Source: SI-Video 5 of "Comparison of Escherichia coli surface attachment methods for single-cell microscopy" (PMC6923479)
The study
The authors immobilise E. coli on glass with different adhesives (poly-L-lysine in three protocols, PEI, Cell-Tak, APTES) or on an agarose gel pad, and measure growth rate, cell size, internal pH and how flat the cells lie.

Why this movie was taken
It is the example time lapse for polyethylenimine (PEI), a cationic polymer coated on the coverslip and rinsed off with water before cells are loaded. Strain EK03: K-12 MG1655 with a sticky-flagella mutation and a pHluorin plasmid. Single panel, phase contrast, 100x objective; cells appear dark with a white halo, and no fluorescence is shown. Cells were grown in a flask at 37 °C, then imaged at 23 °C in a flow chamber with fresh medium (probably MM9) at 4 µl/min. One image every 5 min, 12 h in total. No scale bar; no printed clock.

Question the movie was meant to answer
How do cells on this surface behave over 12 h, in growth, division, shape and attachment?

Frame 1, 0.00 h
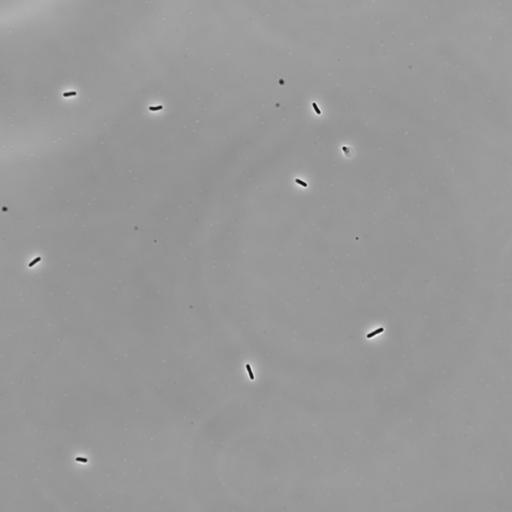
Single *E. coli* rods are held on glass by a mussel adhesive. The coating is most likely Cell-Tak rather than PEI: this is the sixth of seven numbered videos, the first is the only 10 h series (APTES) and the seventh shows colonies on a gel pad. Cell-Tak is a film of polyphenolic mussel proteins adsorbed to the coverslip (PMC7138128); such proteins pair DOPA with lysine (PMC7403305). Lysines could attract the phosphates of the outer membrane's lipopolysaccharide and catechols could add hydrogen bonds, while the sticky flagella may add anchorage. A healthy rod inserts new wall along its sides, guided by MreB, keeps its width nearly constant, and splits at midcell through the FtsZ ring. Each daughter must then stay bound, slide aside or leave with the flow. The movie asks whether adhesion lets this cycle run; the drop from 37 to 23 °C should slow growth in any case.

At the start, the cells are sparse and separate, so each can be followed as its own lineage. Eight lie flat as straight or slightly bent rods, evenly phase-dark, which suggests dense cytoplasm and no gross lysis. The longest are about half again the length of the shortest, as expected of an unsynchronised population; no cell shows a clear constriction. A ninth object, short with a blurred end, is probably a cell attached by one pole and tilted off the glass. Growth and viability cannot be judged from one frame.

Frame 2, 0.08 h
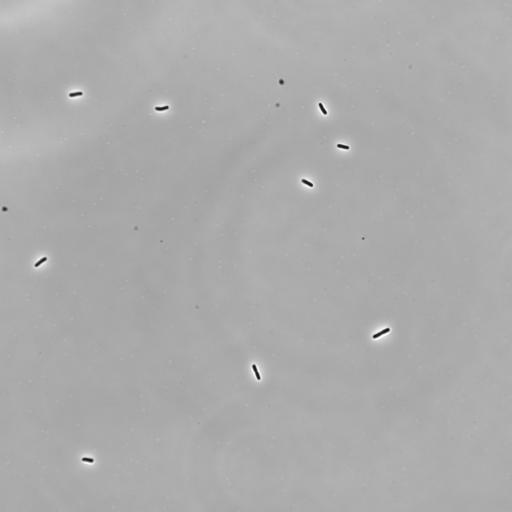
The tilted ninth cell has moved from a one-point attachment to lying along the glass: within one 5 min interval its blurred stub became a sharp, evenly dark rod, as long as the shorter neighbours. This supports the earlier reading of a pole-tethered cell. Its sharp pole stayed almost in place relative to the other cells, while the free end came down on the opposite side from where it had leaned, so the cell probably pivoted about that pole. Brownian motion or flow could have swung the free end until its outer membrane met the adhesive protein film, after which many weak contacts would hold more of the side wall; flagella may also have helped.

The other eight cells keep their spacing and angles, moving only with a shared sample shift, so they hold their places over this interval. None visibly lengthens or constricts, which is uninformative: at 23 °C, growth over 5 min would probably be only a few percent.

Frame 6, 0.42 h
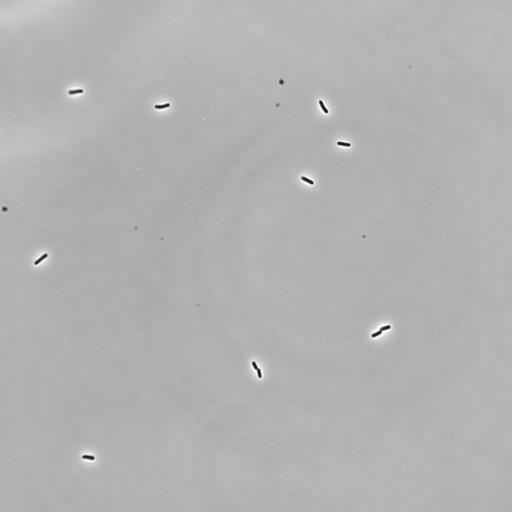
The two longest cells finish division within this 20 min, so attachment to the mussel-protein film has not stopped septation or cytoplasmic growth so far. Both show a midcell notch by 0.25 h, as expected of FtsZ-guided septal wall synthesis. The lower cell then bends at its notch by 0.33 h, while the longer one stays straight until its halves shift sideways between 0.33 and 0.42 h.

In both pairs the outer poles stay nearly in place and the new poles slip past each other. Probably each half is held somewhere near its outer pole, so elongation compresses the junction end-on until amidases split enough septal wall for it to buckle. The daughters still touch, so a remaining wall or envelope link cannot be excluded.

The undivided cells lengthen by roughly 7 to 20% since the start at constant width, consistent with MreB-guided side-wall insertion and a doubling time of probably a few hours. All lineages remain attached, and no cell pales as lysis would predict.

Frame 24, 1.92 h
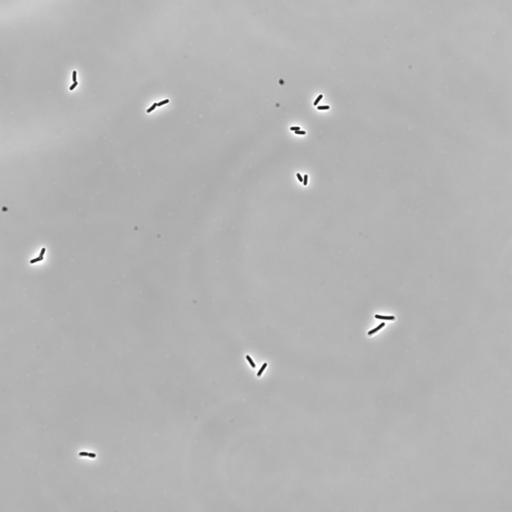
Growth and division continue on the mussel-protein film, but the anchorage of several cells is loose. Of the seven lineages still single at 0.42 h, six have become pairs and the last, at the bottom left, has a deep midcell notch. Growth is uneven. Since 0.42 h the pair from the longest founder has nearly doubled in cell area, the other early pair has grown by about two thirds, and the notched cell by about a third. Doubling times are thus probably about 1.6 to 3.6 h, with width steady and no visible lysis.

One undivided cell swings through most of a right angle by 0.50 h, and several separated daughters pivot, one reversing direction. The cell that flattened at 0.08 h does not stay down: it turns crosswise by 0.75 h and lifts one half by 0.92 h. By 1.08 h a rod with the same blurred half stands two to three cell lengths away, and by 1.17 h a pair lies beside that spot, so the cell probably hopped while tethered and then divided, though replacement cannot be excluded. Anchorage is probably concentrated in a few contacts, often polar, with Brownian motion, flow or residual flagellar activity turning the cells; new wall carrying few bonds could contribute.

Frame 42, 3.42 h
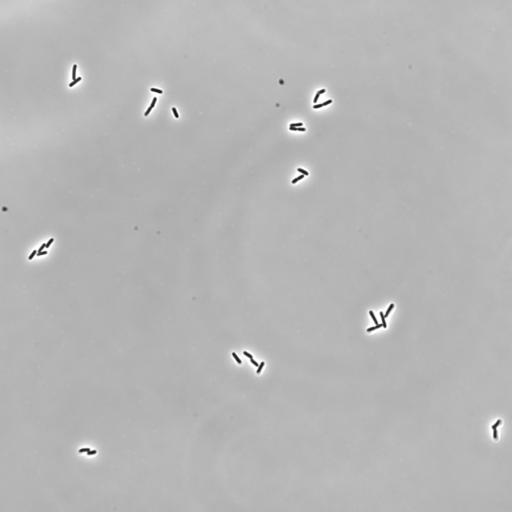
The adhesive lets a second round of division run, but many cells are held only at a point. In the longest founder's family, one daughter folds at midcell by 2.25 h and the other splits by 2.67 h, about 2 h after the first division, which fits the earlier estimate. The bottom-left lineage completes its first visible split by about 2.2 h and then grows by only about a fifth, so rates differ between lineages.

Division also frees daughters. In the lower-middle pair, one cell splits between 2.42 and 2.50 h; one daughter stays, and a short cell of matching length appears on the far side of the sibling, probably released and recaptured within 5 min. Near the top, another cell pivots about its inner pole, then divides; by 3.42 h one daughter lies a few cell lengths away.

In the left-most lineage, one cell tilts up by 2.17 h and stays blurred until 2.83 h, then lies flat as two daughters by 2.92 h. It probably grew and divided while swinging on a polar tether, so full side-wall contact is not required.

By 2.42 h a new cell, probably carried in by flow, has attached at the right; it later divides. The surface thus still captures cells, and no cell shows lysis.

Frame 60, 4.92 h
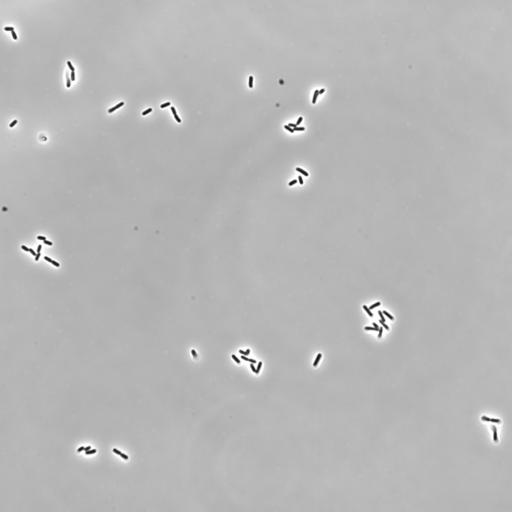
Division on the mussel-protein film now feeds both attached clusters and a loose pool, because separation often frees a daughter. Near the top, a constricted cell splits by 3.67 h: one daughter lies a few cell lengths away, and the other, still in place, is gone by 3.92 h. In the top-right lineage, a cell swings round by 4.17 h and has left by 4.42 h. Probably the side without the tethered pole inherits few surface bonds, so flow can take it.

The displaced daughter stands nearly on end at 4.67 h, then lies flat and longer by 4.92 h, so growth continues on a point contact. Newcomers appear away from the clusters; some stay, and the top-left one divides, but one present at 4.42 h is absent at 4.67 h. They could be released relatives or cells from upstream.

The right-central cluster divides again between 4.17 and 4.92 h, keeping a roughly 2 h cycle. The bottom-left lineage reaches three cells by 4.42 h but adds only about a fifth to its area over this interval. I see no lysis, so losses look like detachment.

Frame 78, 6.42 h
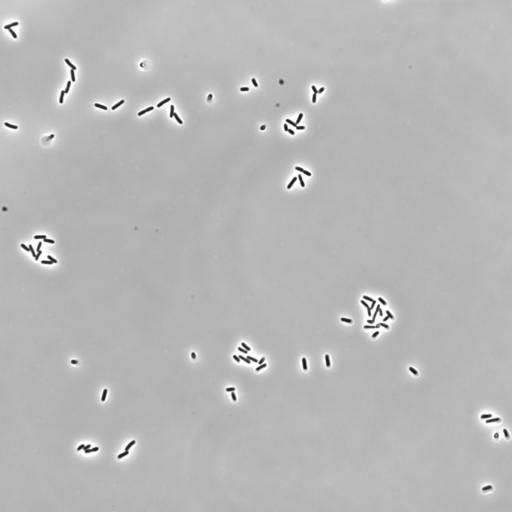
Growth and septation continue, and division is now the step at which the surface most clearly lets cells go. The lone cell between the two lower clusters lengthens, notches by 5.67 h and splits by 5.83 h. One daughter stays; the other turns crosswise, then lies farther away by 6.17 h and holds there. Probably it hops across the adhesive film by breaking and reforming a few bonds. In the lower-middle cluster, a cell swings out by 5.92 h; a notched rod beyond it at 6.17 h, probably the same cell, divides by 6.33 h, so relocation does not stop an advanced septum.

The right-central cluster divides on, its daughters pivoting into gaps at steady width. Singles appear beside it and elsewhere, released daughters or cells from upstream. A pale, irregular object near the left edge, there since 4.67 h, now resolves as a tilted rod, so it was probably a cell standing on its pole.

The bottom-left trio again adds only about a fifth to its area, yet stays dark and attached: slow growth without evident lysis. Adhesion damage or prior physiology could explain it.

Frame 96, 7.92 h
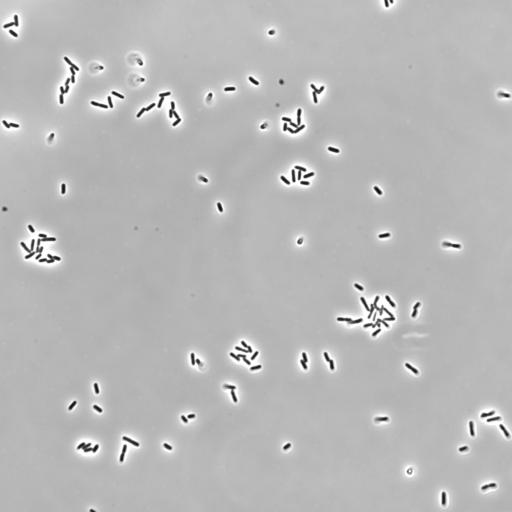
The adhesive surface is now filling by two routes: attached lineages keep dividing, and the bare glass gains more than a dozen isolated cells. The three-cell cluster in the upper middle becomes six, pivoting as it grows. The two singles beside the lower-middle cluster lengthen and split, one by 7.67 h, the other by 7.92 h, so capture does not arrest growth.

Most newcomers stay where they land, showing that the mussel-protein film still binds cells after 7 h. Several lie tilted with one end blurred. Defocused or streaked cells appear at 6.67, 7.67 and 7.92 h, probably drifting above the glass or loosely tethered. The rising supply could be released daughters or upstream cells. Losses continue: a short cell at the lower left is gone by 7.17 h.

In the right-central cluster, inner cells look paler and thinner. Overlapping phase halos probably explain this, because cells inside the growing gel-pad colonies of the same study look paler too; slight lifting is also possible, and neither is evidence of lysis. The slow bottom-left trio now appears as four.

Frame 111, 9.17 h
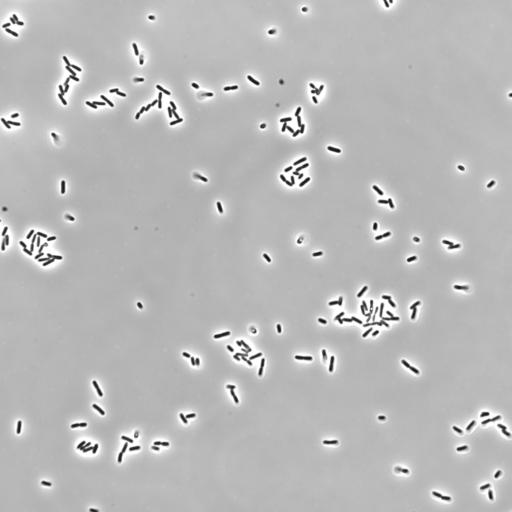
Growing cells on the mussel-protein film now seed their own surroundings: several tilted cells apparently divide and leave both daughters on the glass nearby. In the middle of the field, a rod held by one end at 8.67 and 8.75 h is replaced by 8.83 h by two short rods, one in place and one a few cell lengths away. To its right, another tilted rod, still half lifted at 9.00 h, is replaced by a short pair by 9.17 h. This favours local release and recapture as a source of newcomers, though upstream cells cannot be excluded.

The defocused cells at upper left stayed in place until 8.17 h, and flat rods occupy some of these sites by 8.33 h, so those were probably tethered rather than drifting. Flattening is not inevitable: one cell near the centre remains tilted throughout.

The upper-middle cluster keeps dividing, while some isolated singles barely lengthen and the bottom-left group remains slow. Pale inner cells in the right-central cluster persist without visible bursting, so lysis is still unproven.

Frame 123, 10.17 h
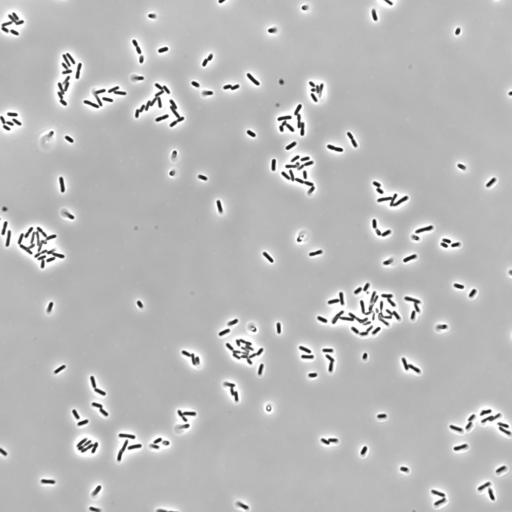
Attached lineages keep dividing while cells moving through the liquid continue to reach the adhesive. Several long rods finish septation: the one left of the right-central cluster is two cells by 9.50 h, the pair near the bottom centre separates, and two other rods fold at midcell. By 9.50 h a half-lifted rod to the right has lost its blurred part, leaving a short flat cell, probably because the unattached daughter was released at division.

By 9.83 h full-length rods lie against two attached groups at upper right, one of them already at 9.75 h, far too quickly for growth. One then pivots and shifts away over 20 min, so initial capture is weak. Streaks at 9.50, 9.58 and 10.00 h all run along the same axis, as expected of cells carried by the flow during exposure, which keeps transport from outside the field as likely as local recapture.

The bottom-left group hardly changes and some singles barely lengthen, so growth remains uneven. The right-central cluster's inner cells rearrange and still vary in darkness without visible bursting; tilt or halo overlap remains plausible.

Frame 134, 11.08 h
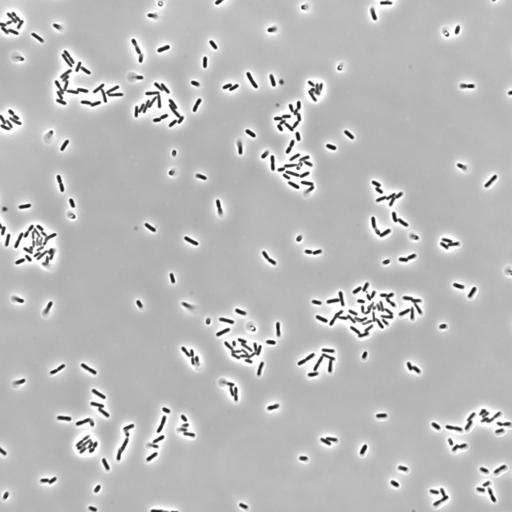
Attached cells keep dividing, and several septations now show how the adhesive partitions daughters between staying and leaving. The cell near the centre that had stayed tilted becomes a short, sharp body by 10.33 h and changes little afterwards; probably its unattached half separated and drifted off, leaving the tethered daughter. A half-lifted rod left of the right-hand pair loses its blurred part in the same way by 11.00 h, and a long rod right of the upper-middle cluster folds by 10.50 h, then only one half remains by 10.67 h.

Held cells can still move: a long rod at the right disappears by 10.33 h while one of similar length appears a few cell lengths away, then folds at midcell by 10.67 h, probably the same cell relocated. Capture continues too, with new singles landing and an upright cell below centre, still on end at 10.50 h, apparently lying flat by 10.58 h.

The compact bottom-left group now resolves as more short cells, so it is slow rather than arrested. Cluster interiors remain uneven in darkness, without clear lysis.

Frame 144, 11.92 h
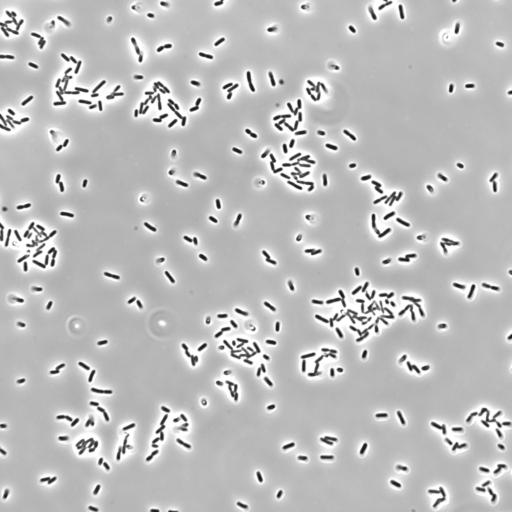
At the end, the mussel-protein film still permits growth and division, but holds many cells by only part of their surface. At the lower left, a rod folds at midcell by 11.33 h and its daughters separate by 11.50 h, while a neighbour lengthens at steady width. Two half-lifted rods farther left become short, flat cells, one by 11.50 h and the other by 11.92 h, again probably because the untethered daughter left at septation.

Capture can be gradual: an upright newcomer, present by 11.50 h, lies flat by 11.92 h, presumably as more adhesive contacts form. A tilted rod appears beside a single cell by 11.25 h, too fast for growth, and is a short, flat body by 11.58 h. Drift streaks and two defocused cells show that transport continues.

The compact bottom-left group remains slow, and cluster interiors show no clear lysis. Cell area in the field has doubled about every 2.4 h throughout, so the surface behaves as a leaky anchor that sustains proliferation. Growth still varies between lineages, and detachment and arrivals make field totals an indirect measure of growth rate.

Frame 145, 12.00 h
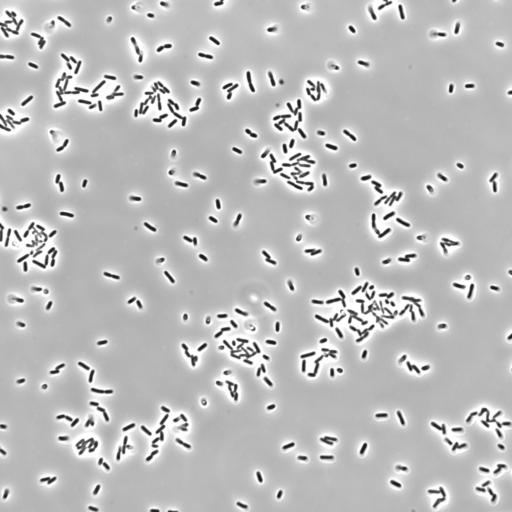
Over the last 5 min, the adhesive takes in about as many new bodies as steady growth could add, and they appear at full size on bare glass, which growth cannot do. Two upright cells, one left of centre and one beside the upper-middle cluster, now lie flat close to where they stood, and a third at upper right is mostly down with one end still blurred. This supports a polar contact being followed by side-wall contacts to the protein film. Several short, end-on bodies and a few rods are new, about seven in all. The two defocused cells have left their positions and another hovers above the lower-middle cluster, so some newcomers may be such cells landing, but no link can be traced.

Release continues too: the notched rod at the right loses one half, and an upright body appears a few cell lengths away, possibly that daughter recaptured. A rod near the top swings through roughly a right angle, so even flat-looking cells can be weakly held. Elongation is not measurable over this interval, and no cell visibly lyses.

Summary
*E. coli* here is held on Cell-Tak, a film of mussel polyphenolic proteins, probably by contacts between its DOPA and lysine residues and the outer membrane, while each cell inserts side wall at steady width and divides at midcell. Of nine sparse cells at 0.00 h, eight had become visible pairs by 1.92 h and the last, at the bottom left, by about 2.2 h; attached clusters were established by 6.42 h. The fastest lineages divided roughly every 2 h early on, while the bottom-left one needed about 5 h to double. Adhesion was often partial: cells pivoted, tilted, hopped, or grew and divided while apparently tethered by one pole. Division often freed a daughter, probably because it inherited few surface bonds; some seem to have been recaptured nearby. From about 2.4 h, and heavily after 6.5 h, new cells also landed on bare glass, either released relatives or cells carried in by flow. Upright arrivals sometimes lay flat within 5 to 15 min, probably as more bonds formed. By 12.00 h clusters, singles and tilted cells shared the surface, which still captured and lost cells. I saw no clear lysis.

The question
The movie answers it for Cell-Tak, not PEI: it is the sixth of seven videos, the first being the 10 h APTES series and the seventh plainly a gel pad. It clearly shows repeated growth and division for 12 h, with mostly rod-shaped, phase-dark cells (0.00, 1.92, 6.42 and 10.17 h). Cell area in the field rose about 31-fold, doubling every 2.4 h in each part of the movie, close to the 157 min the study's supplement lists for *E. coli* B/r in minimal medium at 23 °C. The total mixes growth with arrivals and losses, so early isolated pairs (about 1.6 to 3.6 h) remain the best evidence. It also clearly shows incomplete attachment: cells rotate, relocate, tilt or leave, and arrivals continue (1.08, 3.67–4.42, 9.83 and 11.92–12.00 h). In the gel-pad movie, daughters stay in compact colonies and bare areas stay empty, so spreading belongs to the open, flowing chamber. The PEI movie shows clusters and arrivals too, with an increase of only about 8-fold; these are single fields, so coatings cannot be ranked from them. Phase contrast cannot establish viability, internal pH or mild envelope damage.

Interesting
1. Release often coincides with septation, while one daughter stays (2.50, 3.67, 5.83, 11.00 h). Bonds may be concentrated near one old pole. The association is fairly secure, the mechanism a guess. Earlier work on Cell-Tak found lower adhesion of long rod-shaped bacteria (cited in PMC7138128). Label old poles and flagella, image the contact area by interference reflection or TIRF, and compare strains without flagella.

2. The bottom-left lineage makes a pair by about 2.2 h, remains small at 6.42 h and is still compact at 12.00 h, while the right-central one spreads. Slow growth is clear; its cause is not. It could reflect inherited physiology or stronger, more damaging adhesion. Vary coating density and measure growth before and after attachment in the same cells.

3. Inner cells of the right-central cluster look paler and thinner from about 7.9 h, and the left cluster shows something similar at 12.00 h. Lost cytoplasmic density is possible, but cells inside growing gel-pad colonies and the largest PEI cluster also look paler, so halo overlap or tilt is more likely. Test with z-stacks, propidium iodide, membrane dye and pHluorin.

